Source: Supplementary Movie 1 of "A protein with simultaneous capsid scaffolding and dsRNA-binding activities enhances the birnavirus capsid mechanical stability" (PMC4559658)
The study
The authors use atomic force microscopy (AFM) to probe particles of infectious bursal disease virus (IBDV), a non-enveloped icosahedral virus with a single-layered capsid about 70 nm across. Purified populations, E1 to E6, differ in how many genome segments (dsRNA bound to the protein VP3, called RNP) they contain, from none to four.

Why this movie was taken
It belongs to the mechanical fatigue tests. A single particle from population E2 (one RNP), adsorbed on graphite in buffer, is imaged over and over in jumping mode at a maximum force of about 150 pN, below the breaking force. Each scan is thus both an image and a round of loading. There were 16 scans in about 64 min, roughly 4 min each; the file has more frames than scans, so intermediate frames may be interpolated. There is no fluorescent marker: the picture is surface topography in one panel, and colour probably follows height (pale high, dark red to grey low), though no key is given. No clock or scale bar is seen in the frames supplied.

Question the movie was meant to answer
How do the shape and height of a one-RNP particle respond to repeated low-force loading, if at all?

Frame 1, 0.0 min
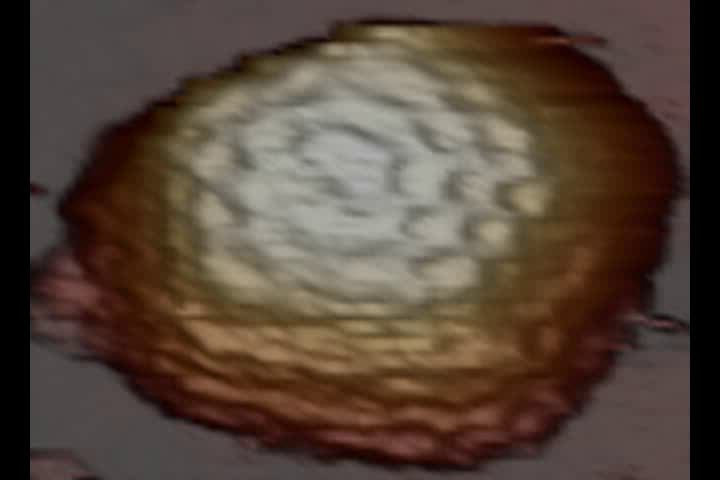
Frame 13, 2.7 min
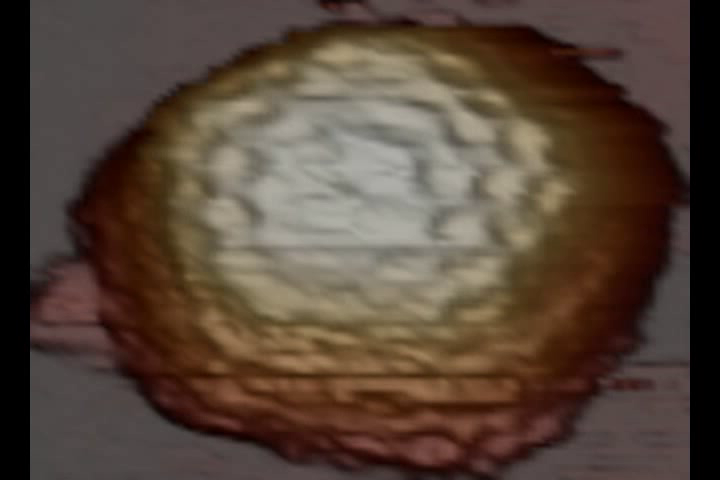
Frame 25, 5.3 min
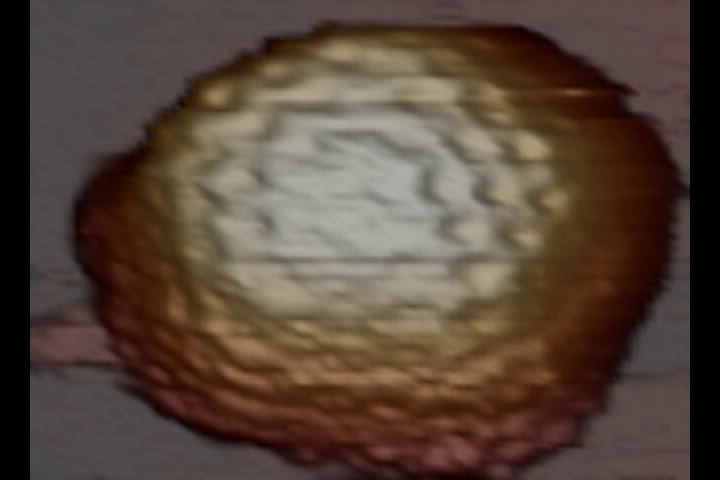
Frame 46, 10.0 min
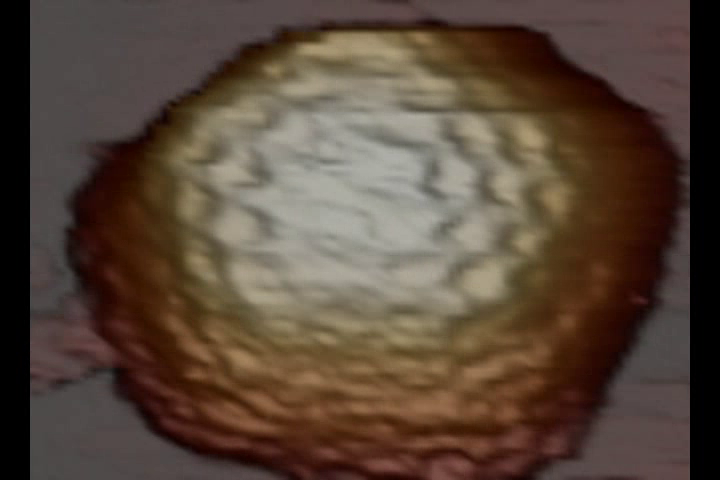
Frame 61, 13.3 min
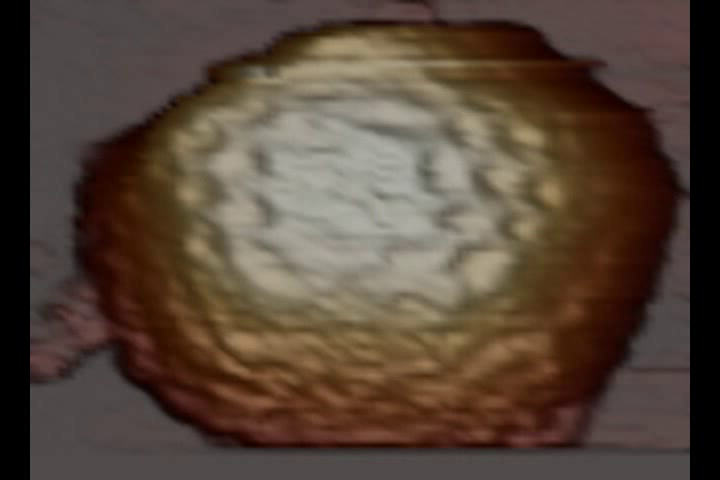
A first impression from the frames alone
Crown step recurs in three successive scans, then disappears: a possible healing seam in the VP2 wall. The frames show a straight step at nearly the same place on the lower crown in three successive scans (1.8, 3.5 and 7.3 min). By 7.3 min it borders a plate-like block whose ends are cut obliquely, across the scan lines. By 10.0 min the crown is continuous again. The notes call this brief tip-contact jumps. However, random jumps should not return to the same capsid site, and a tip jump alone does not easily make oblique ends. A row of trimers may have slipped and then re-seated, so the shell would carry and repair damage before the lasting breach. Self-repair of capsids is known for other viruses. A similar step returns low on the crown at 18.2 and 19.9 min, shortly before the notch. The main caution is that the step runs along the scan direction.

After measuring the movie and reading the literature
Returning line on virus: probably a scanning artefact
A straight line returns at nearly the same place on one virus particle in three successive scans and then goes; it is more likely a microscope scan-line jump than a crack that heals, but the test that would decide needs raw data that are not available.

The tests that would decide this, trace against retrace and a rotated scan, cannot be run on a rendered movie. What follows is therefore a judgement about one particle.

The first reader saw a straight step on the lower crown of a one-RNP IBDV particle in three successive scans, then gone, and proposed a VP2 seam that heals. The line is real: it is in 3 of the 8 pre-breach scans examined, each a separate image. It stays within 0-4 px of one place on the capsid between those scans, or about 8 px by the least favourable reference. Random placement gives such a run in 1.6-9.3% of trials depending on tolerance, and the pattern was chosen after the fact. Three further facts fit a real feature: contrast rises over the three scans, the line stops at the crown and does not cross the flanks, and it is nearly absent afterwards.

Healing is still not supported. The line lies along the fast-scan axis to a few px, and the plate's lower edge is a second scan-parallel line of opposite sign, as a band of offset scan lines would give. Similar lines occur elsewhere on this particle and on the only other filmed particle, although a fixed site could not be tested there. The oblique right end of the plate is an ordinary knob border present in all seven other scans; the left end is confirmed by measurement only in frames 1, 9 and 17, and by eye in two more. Displacement across the line stays within the clean range except in one pair, by 1 px. A purely vertical slip is unmeasured. Lines at 18-20 min lie lower on the capsid, and the lasting notch opens at the left edge.

The likeliest cause, inferred and untested, is a switch of tip contact or force as the tip leaves the crown across a groove already visible in scan 1. That would let an artefact return to one capsid site. Fig. 3a '1' resembles scan 2 without the line; if it is the opposite scan direction of that pass it meets the reader's refutation test, but the match is by eye. The graphite test was mixed and missed a plain line, so it settles nothing.

The paper describes fracture then collapse, not healing, and Fig. 3 and Supplementary Fig. 4 do not show the line on this particle. The nearest opened work on reversible fracture concerns vaults and microtubules. I put artefact at about 80%, a sharpened natural groove at 13% and reversible slip at 6-7%.

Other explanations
(1) Trimer row slips and re-seats, about 7%. FOR: 3 successive scans, one site, rising contrast, confined to the crown, then absent. AGAINST: needs a lattice row lying along the scan axis over a curved shell; no clear displacement; the later notch opens at the left edge, not here (frame 108). Vertical slip is unmeasured.
(2) Natural groove sharpened by tip state, no jump, about 13%. FOR: slanted groove present in frames 1, 46, 62; explains capsid-fixed position and confinement to the crown. AGAINST: those grooves slant or curve, the line is straight and crosses several knobs.
(3) Chance placement of line glitches: a form of the artefact account; 1.6-9.3% by tolerance, so weak unless allowance is made for post hoc choice.
(4) Held or blended video frames: excluded, the three scans are distinct (mean change about 9-12 grey levels).

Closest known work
Nearest opened: PMC4559658 (the source): same particle, small fracture followed by loss, no healing in the passages read.
PMC3595926 (adenovirus fatigue, opened at passages): same method, progressive loss; the word search returned no healing passage.
PMC5064368 (vaults at low pH, opened at passages): discusses lateral fractures and self-healing in microtubules and cites Llauro 2014 on reversible vault fracture; a different cage.
PMC13330545 (viruses under force, opened at passages): cyclic loading often ends in irreversible damage; lists a self-healing engineered protein lattice among its references.
PMC13031453 (AFM review, opened at passages): TMV rifts that develop under fatigue.
PMC3945774 (Llauro 2014): tried, not available, unread.
Left as new: nothing established; only an unproved chance of reversible slip in a birnavirus shell.

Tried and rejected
Graphite baseline test: mixed, and it also missed the obvious line at row 374 (0 and +3), so it cannot count either way. Scan-line pitch from spectra: 2.67, 4 and 8 px peaks look like scaling or compression. A 4-5 px compression across the line against frame 46: the same appears between line-free scans and that frame. Left-end matching in frames 46, 62, 77, 93: wrong shifts, withdrawn as evidence. Movie 2 registration failed. Fig. 3a could only be matched by eye; not readable in the sandbox. Height in nm not attempted: no colour key.

